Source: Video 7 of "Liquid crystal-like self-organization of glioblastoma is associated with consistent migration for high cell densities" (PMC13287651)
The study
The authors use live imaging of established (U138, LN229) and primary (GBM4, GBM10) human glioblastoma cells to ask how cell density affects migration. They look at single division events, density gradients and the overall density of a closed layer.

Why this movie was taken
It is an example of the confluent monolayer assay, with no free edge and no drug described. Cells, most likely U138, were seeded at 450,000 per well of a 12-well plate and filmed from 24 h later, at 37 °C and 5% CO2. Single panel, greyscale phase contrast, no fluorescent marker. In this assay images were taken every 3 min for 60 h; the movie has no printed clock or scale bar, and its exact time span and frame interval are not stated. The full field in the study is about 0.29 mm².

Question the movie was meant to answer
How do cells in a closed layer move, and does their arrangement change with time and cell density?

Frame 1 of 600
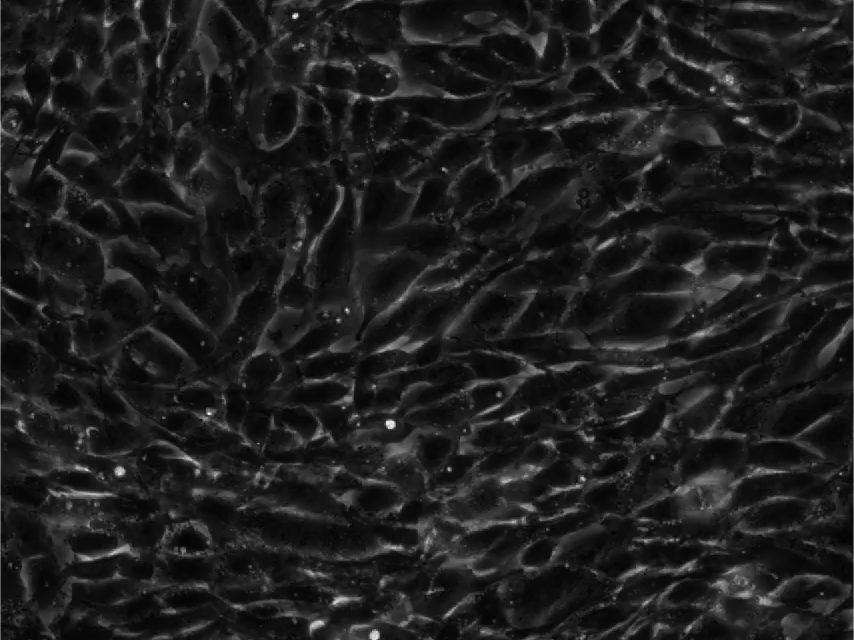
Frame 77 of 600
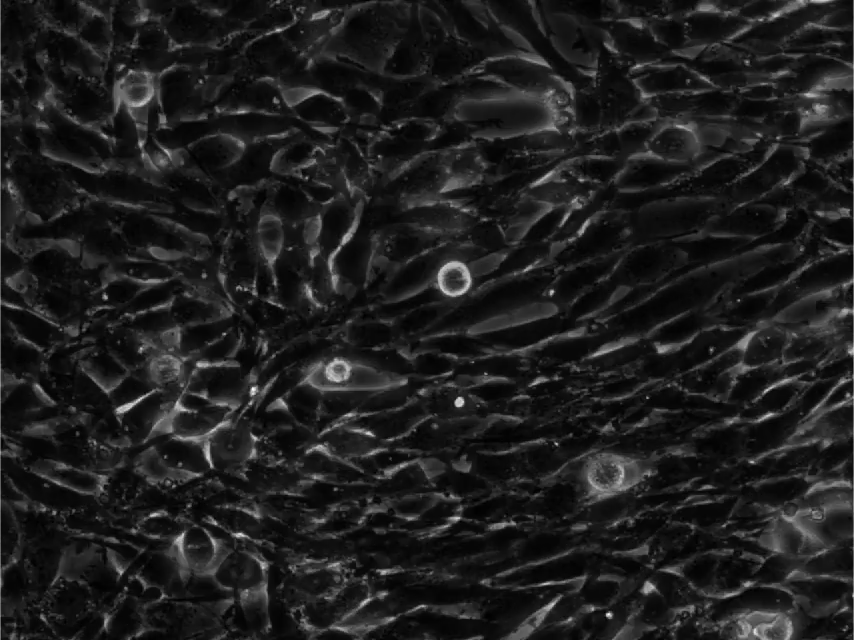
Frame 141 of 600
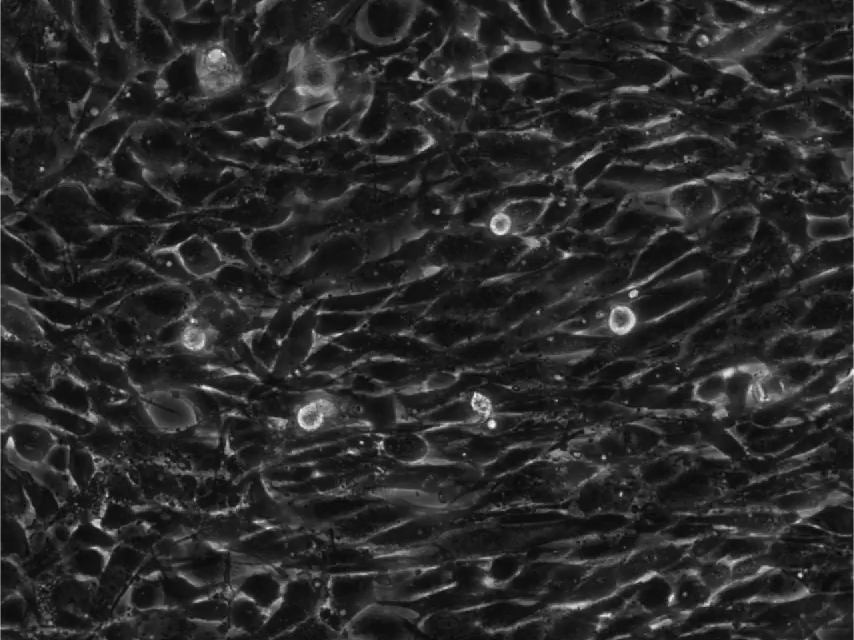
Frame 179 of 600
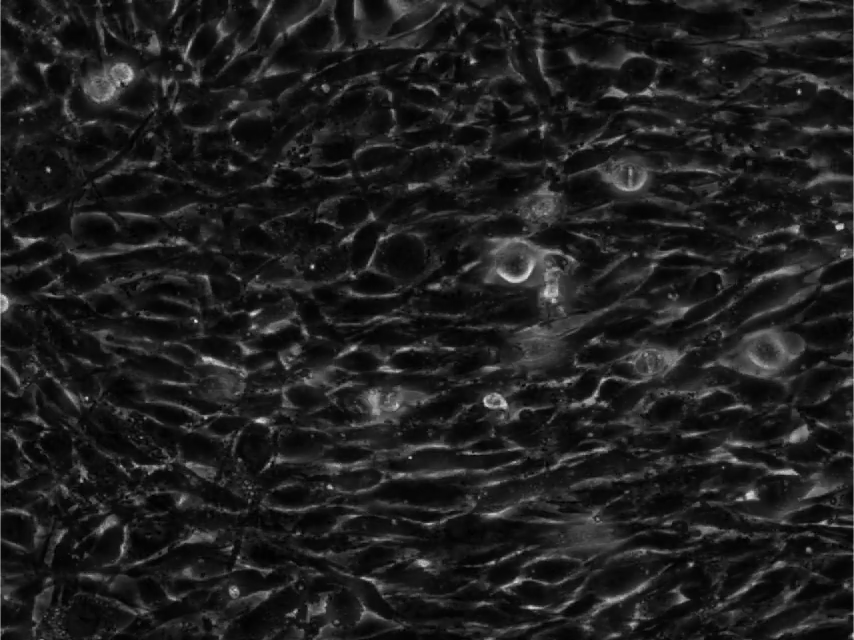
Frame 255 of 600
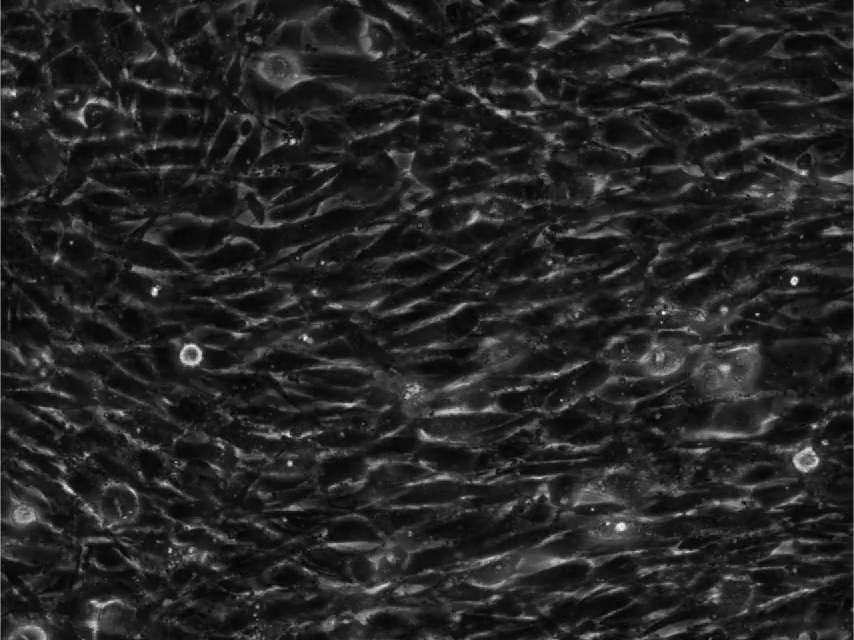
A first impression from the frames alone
A dividing sheet becomes more ordered with time and partitions motion into short-lived, cell-wide opposing files. Seen and measured in the notes: the order score climbs from about 0.5 to about 0.9 by frame 405 and holds while cells repeatedly round up and divide. Transverse motion falls by nearly half. Axial motion falls less and later partly recovers, with almost no net flow. Crowding would be expected to slow all motion, but here the loss is selective. Inference: alignment removes one mode of motion while leaving neighbour sliding as a low-resistance route, so dense glioma layers stay mobile without a leader or free edge. Striped texture may exaggerate the anisotropy.

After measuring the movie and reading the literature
Crowded glioma cells align and keep sliding lengthwise
As one filmed sheet of brain-tumour cells lines up over about 60 hours, lasting sideways movement fades more than lasting lengthwise movement, but the source paper already reports the alignment and two-way streaming and the separate opposing lanes were not found.

Glioblastoma cells in a closed layer crowd as they divide, and many cell sheets then slow down. The first reader proposed that this U138 layer orders itself, loses sideways motion selectively and splits into short-lived opposing files.

Two parts fail or weaken. The opposing files were not found. Cells across the axis become independent within about 50-70 µm but are never opposite more often than chance, in any of six time windows, and the profile matches that of unordered GBM10. Lanes thinner than the measuring window remain possible. The raw speeds are also unsafe evidence. They show sideways speed falling about 30% and lengthwise speed about 15%, but when a constant 3:1 motion was imposed with matched noise, the measured ratio drifted from about 2.0 to 2.4 by itself.

The ordering is real: nematic order rises from 0.44 to 0.84 by frame 401 and then holds. A selective loss survives in a fairer measure, motion that persists over several frames. It recovers both directions equally in early and late frames. In U138, persistent lengthwise motion falls to 0.49 of its starting value and sideways motion to 0.19; the difference is 2.5-fold (interval 1.6-3.7). Lengthwise motion is therefore reduced, not spared.

One field per line was available. GBM4, which also orders, shows the same (0.84 and 0.29). LN229 does not: both fall to about 0.15. GBM10 has no persistent motion to compare. That is two of two ordering movies and neither of the two others.

The best explanation is non-polar, two-way migration along a shared nematic axis. What is seen is the association. That alignment causes it, or provides a low-resistance route, is untested. Within single frames, better-aligned regions move more lengthwise and less sideways in 6 of 6 U138 windows, but LN229 shows a weaker contrast of the same sign in 6 of 6, and the U138 contrast does not grow with time. Density, time and order rise together, and the authors say causality is not established.

The source paper already carries the finding. It plots rising order (Fig. 6A), velocity increasingly parallel or anti-parallel to the axis (Fig. 6D-F) and more effective motion in ordered regions (Fig. 7B), and the video legend names anti-parallel streams. The supplement's images could not be displayed. The same group earlier reported U138 packs of 2-3 cells lasting 1.5 h, and other glioma work describes two-way streams. What remains is a component-by-component account of preserved motion, a modest refinement.

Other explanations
1. Measurement bias from stripes and noise. It can account for the raw speed-ratio change, but not for the persistent covariance, which is recovered equally in both directions, nor for LN229's equal loss. As the whole explanation about 10%.
2. Unselective crowding slowdown. Describes LN229 (ratio 0.94, interval 0.49-2.00) but not U138 or GBM4, whose intervals exclude 1. About 5% for U138; U138 axial persistence does halve, so a general slowdown is part of the picture.
3. Real alternating lanes. No anticorrelation and opposite-sign fraction <=0.50 in 6 of 6 windows. About 10%; lanes narrower than the ~22-30 px window cannot be excluded.
4. A domain or defect leaving the field rather than cells realigning in place. The upper left is disordered in frames 1-200; compatible with the paper's defect loss; not separated. It could contribute to the order rise.
5. Drift or net flow. Small and removed. Rejected.
6. Line-specific motility with alignment a by-product. Not excluded; the authors leave causality open.

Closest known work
Nearest: PMC13287651 (opened, source). Same: rising nematic order, velocity aligning with the axis, anti-parallel streams, retained mobility. Left as new: only the split of persistent motion into axial and transverse parts.
PMC9818602 (opened passages; same group 2022): U138 packs of 2-3 cells with 1.5 h lifetime, which already covers 'short-lived, cell-wide' groups; no axis split in the passages read.
PMC11095212 (opened passages): mouse NPA glioma in vitro; speed falls 27.6 to 11.7 µm/h over 24 h while alignment and streams form; no axis split seen in the passages read.
PMC9232499 (opened passages): glioma explants and intravital imaging; aligned cells move in equal but opposite directions; swarms moved faster than flocks and streams.
PMC7244185 (opened passages): model; higher density gives bidirectional streams, nematic order high and polar near zero.
Found, not opened: PMC9120158, PMC12247727, PMC11459176.

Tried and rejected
Raw axial/transverse speed ratio as proof of selective loss: rejected after the noise-matched test; my first, milder bias test also showed transverse speed overestimated in early frames (up to 1.42 versus 1.0 late). Lane alternation: not found. Fixed lanes versus cell-carried direction: Eulerian and Lagrangian autocorrelations nearly equal, not discriminating. GBM10 persistence ratio: undefined. Kymographs show streaks but were not quantified. A check timed out for two movies, completed in a check. A check was an invalid file name. Not possible here: labelled nuclei, division block, seeding series; cell counts not attempted.

